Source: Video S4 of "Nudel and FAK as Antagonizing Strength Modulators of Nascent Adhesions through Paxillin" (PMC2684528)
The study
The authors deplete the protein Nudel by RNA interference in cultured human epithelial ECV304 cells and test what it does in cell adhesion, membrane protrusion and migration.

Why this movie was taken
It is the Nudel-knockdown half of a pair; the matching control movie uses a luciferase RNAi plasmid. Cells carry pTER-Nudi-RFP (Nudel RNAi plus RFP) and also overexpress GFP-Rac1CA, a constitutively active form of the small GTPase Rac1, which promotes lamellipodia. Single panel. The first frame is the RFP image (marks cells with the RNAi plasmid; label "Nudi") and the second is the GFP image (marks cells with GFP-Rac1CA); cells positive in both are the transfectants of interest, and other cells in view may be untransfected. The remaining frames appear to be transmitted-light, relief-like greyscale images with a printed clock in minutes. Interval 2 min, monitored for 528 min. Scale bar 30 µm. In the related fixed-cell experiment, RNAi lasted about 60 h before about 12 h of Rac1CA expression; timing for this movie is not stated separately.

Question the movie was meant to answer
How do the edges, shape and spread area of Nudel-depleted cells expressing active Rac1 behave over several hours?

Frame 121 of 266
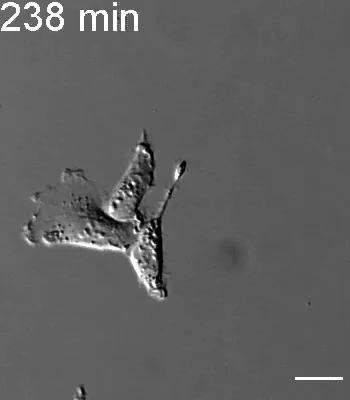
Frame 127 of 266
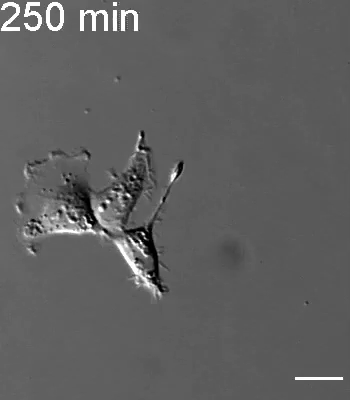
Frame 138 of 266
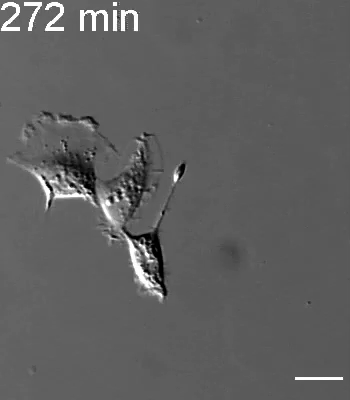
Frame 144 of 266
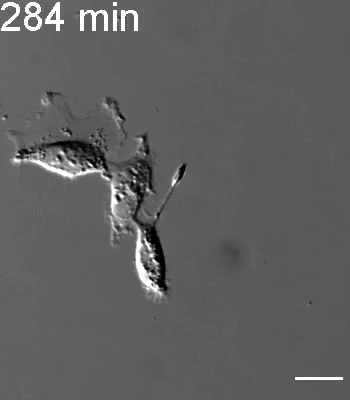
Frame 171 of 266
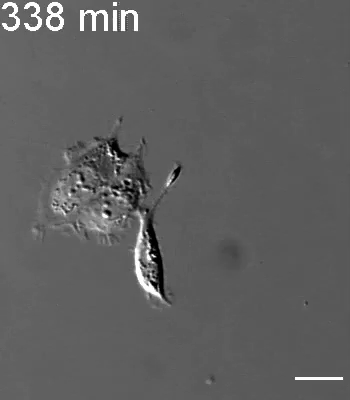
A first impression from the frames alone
A second, longer-lived anchor: the column's lower tip stays put for about 5 hours. Seen in frames: from about 224 to 528 min the pointed lower end stays at nearly the same place, within roughly 5 µm by eye against the fixed out-of-focus speck. Meanwhile the body goes from a column to a spindle, a triangle and back to a column. This corner outlasts the knob by more than 80 min and survives the neighbour's crossing, and spikes persist at it. The notes credit only the knob as a stable adhesion. Inference: in these two cells the deficit may not be adhesions that are short-lived everywhere. A few pointed sites grip for hours while broad sheets fail within minutes, so the defect may lie in making many new adhesions under a sheet rather than in maintaining old ones.

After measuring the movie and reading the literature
A shrunken cell keeps one corner parked
One pointed corner of one Nudel-depleted cell stays within about 5 µm for five hours, but that cell's flank is nearly as still, three of five cells tracked in the paper's other movies also keep an edge in place that long, and the authors already conclude that new adhesions fail while robust older ones remain.

What cannot be tested comes first. The movie has no adhesion marker, there is one Nudi+Rac1CA movie, and its matched control (S3) was viewed but not tracked. Cause and adhesion lifetime are therefore untested.

The observation itself is real, in 1 corner of 1 cell. The column is one of two cells positive for both the RNAi marker and GFP-Rac1CA. From 224 to 528 min its pointed lower corner has a median distance of 2 µm from one spot, with 88% of 153 frames within 5 µm, a maximum of 7.7 µm, and no smoothed excursion above 3.3 µm. Specks show no comparable drift. Meanwhile the left side sweeps some 20 µm, the neighbour crosses, and the knob creeps 7 µm and is reeled in by about 442 min.

What it means is less striking. Within this cell the right flank is nearly as still. Under one dwell criterion, 3 of 5 cells tracked elsewhere hold an outline extreme for at least 5 h: 2 of 2 Nudi cells in S2 (520, 436 min) and 1 FRNK cell (380 min). A FAKOpn cell reaches 284 min and a migrating control 108 min. That criterion picks the best direction and window. A plainer end-by-end measure shows that S2 cells creep: one has only 24% of frames within 5 µm at its top end. With one, migrating, control, motility and Nudel loss are not separated. The corner is also a place more than a structure: its spikes and ruffles change between successive frames, and transmitted light cannot tell one adhesion from serial replacement.

The proposed inference, that making adhesions under new sheets fails while older ones hold, is already the authors' conclusion. They report robust peripheral focal adhesions in Nudel-depleted cells, few nascent adhesions under Rac1CA, and attribute the failure to poor nascent-adhesion formation. Figure S3 shows large paxillin plaques at corners. Figure 1E prints this same corner in place at 510-526 min. In the passages read, the corner is not timed. All figures showing this experiment were opened; Figures 3-6 and most supplementary figures were not. The nearest other paper opened measures longer adhesion lifetime in Nckap1-null fibroblasts lacking lamellipodia. What is left as new is a five-hour dwell in one cell.

One loose end is that the corner formed about 9 µm from a site just vacated by the neighbour's tail; re-use of residue is weakly supported.

My reading, at about 65%, is an ordinary collapsed, immobile cell held by peripheral adhesions as the paper describes. Live paxillin imaging at corners in knockdown, control and speed-matched cells would decide it.

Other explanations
1) No special anchor; an immobile cell has still edges. For: flank nearly as stable; S2 cells hold edges without a comparable tip. Against: the tip range is slightly tighter than the flank's, and body shape and left side changed greatly while the tip stayed. About 40%, overlapping the best explanation. 2) Serial replacement at one site rather than one adhesion: spikes renew between frames. About 50% as mechanism; untestable in DIC. 3) Re-use of residue of the neighbour's tail: fibres visible at frame 112, about 9 µm away. Against: the column was already extending there, and the sites do not coincide. About 10%. 4) Drift or registration artefact: specks fixed, knob and tip move independently. Under 3%. 5) Long anchoring specific to Nudel loss: 2 of 2 S2 cells agree, but the one tracked control (S1) is migrating, and the one FRNK cell also dwells 380 min. FRNK disrupts Nudel-paxillin binding and also reduces motility, so these are not separated. About 10%.

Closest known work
PMC2684528 (opened; source): nearest. Same cells, same conclusion that nascent adhesions fail while peripheral FAs are robust; differs in using fixed-cell stains and not timing this corner. Left as new: only a 5-h dwell in 1 cell. PMC7407199 (opened in passages): Nckap1-null MEFs without lamellipodia have slower FA disassembly and longer FA lifetime on fibronectin, with thin pseudopods adhering at the tip; FA lifetimes measured, different gene. PMC4167701 (opened in passages): filopodial adhesions mature only beside a cycling lamellipodium; a possible route to a corner ringed by failing ruffles; no Nudel. PMC12718634 (search abstract only): CYRI-B loss gives enlarged mature FAs. PMC10431708 (search abstract only): fibroblast tracks steer cancer cells; relevant to rival 3.

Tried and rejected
Speck tracking failed on a library argument and an S2 segmentation returned nothing; rerun as checks. Rejected: drift; 'uniquely stable tip' (flank); 'knob is the better anchor' (creeps 6.9 µm). Not supported: 'specific to Nudel RNAi' (1 FRNK cell dwells 380 min). Measurements against my own reading: a check, with top and bottom ends only, is less clean than a check. S2 cell b in its typical 5-h window has only 72% (bottom) and 24% (top) of frames within 5 µm, and its bottom end moved from y 331 to 269 px over the movie; S2 cell a gives 84% and 72%. So S2 cells creep, and their dwell in a check holds for chosen directions (median over directions 400 and 256 min). The FRNK cell's bottom end is within 5 µm in 95% of frames in its best window, but its 95th-percentile radius in the typical window is 21 µm. A check picks the best of 12 directions and best window, uses every second frame, and its gating drops frames (S2 a: 112 used), all of which favour long dwells. S4 was scored for the tip only. It does detect mobile edges: S1 at most 108 min, median 40. S3, S4's second transfectant and S4's neighbour were not scored.

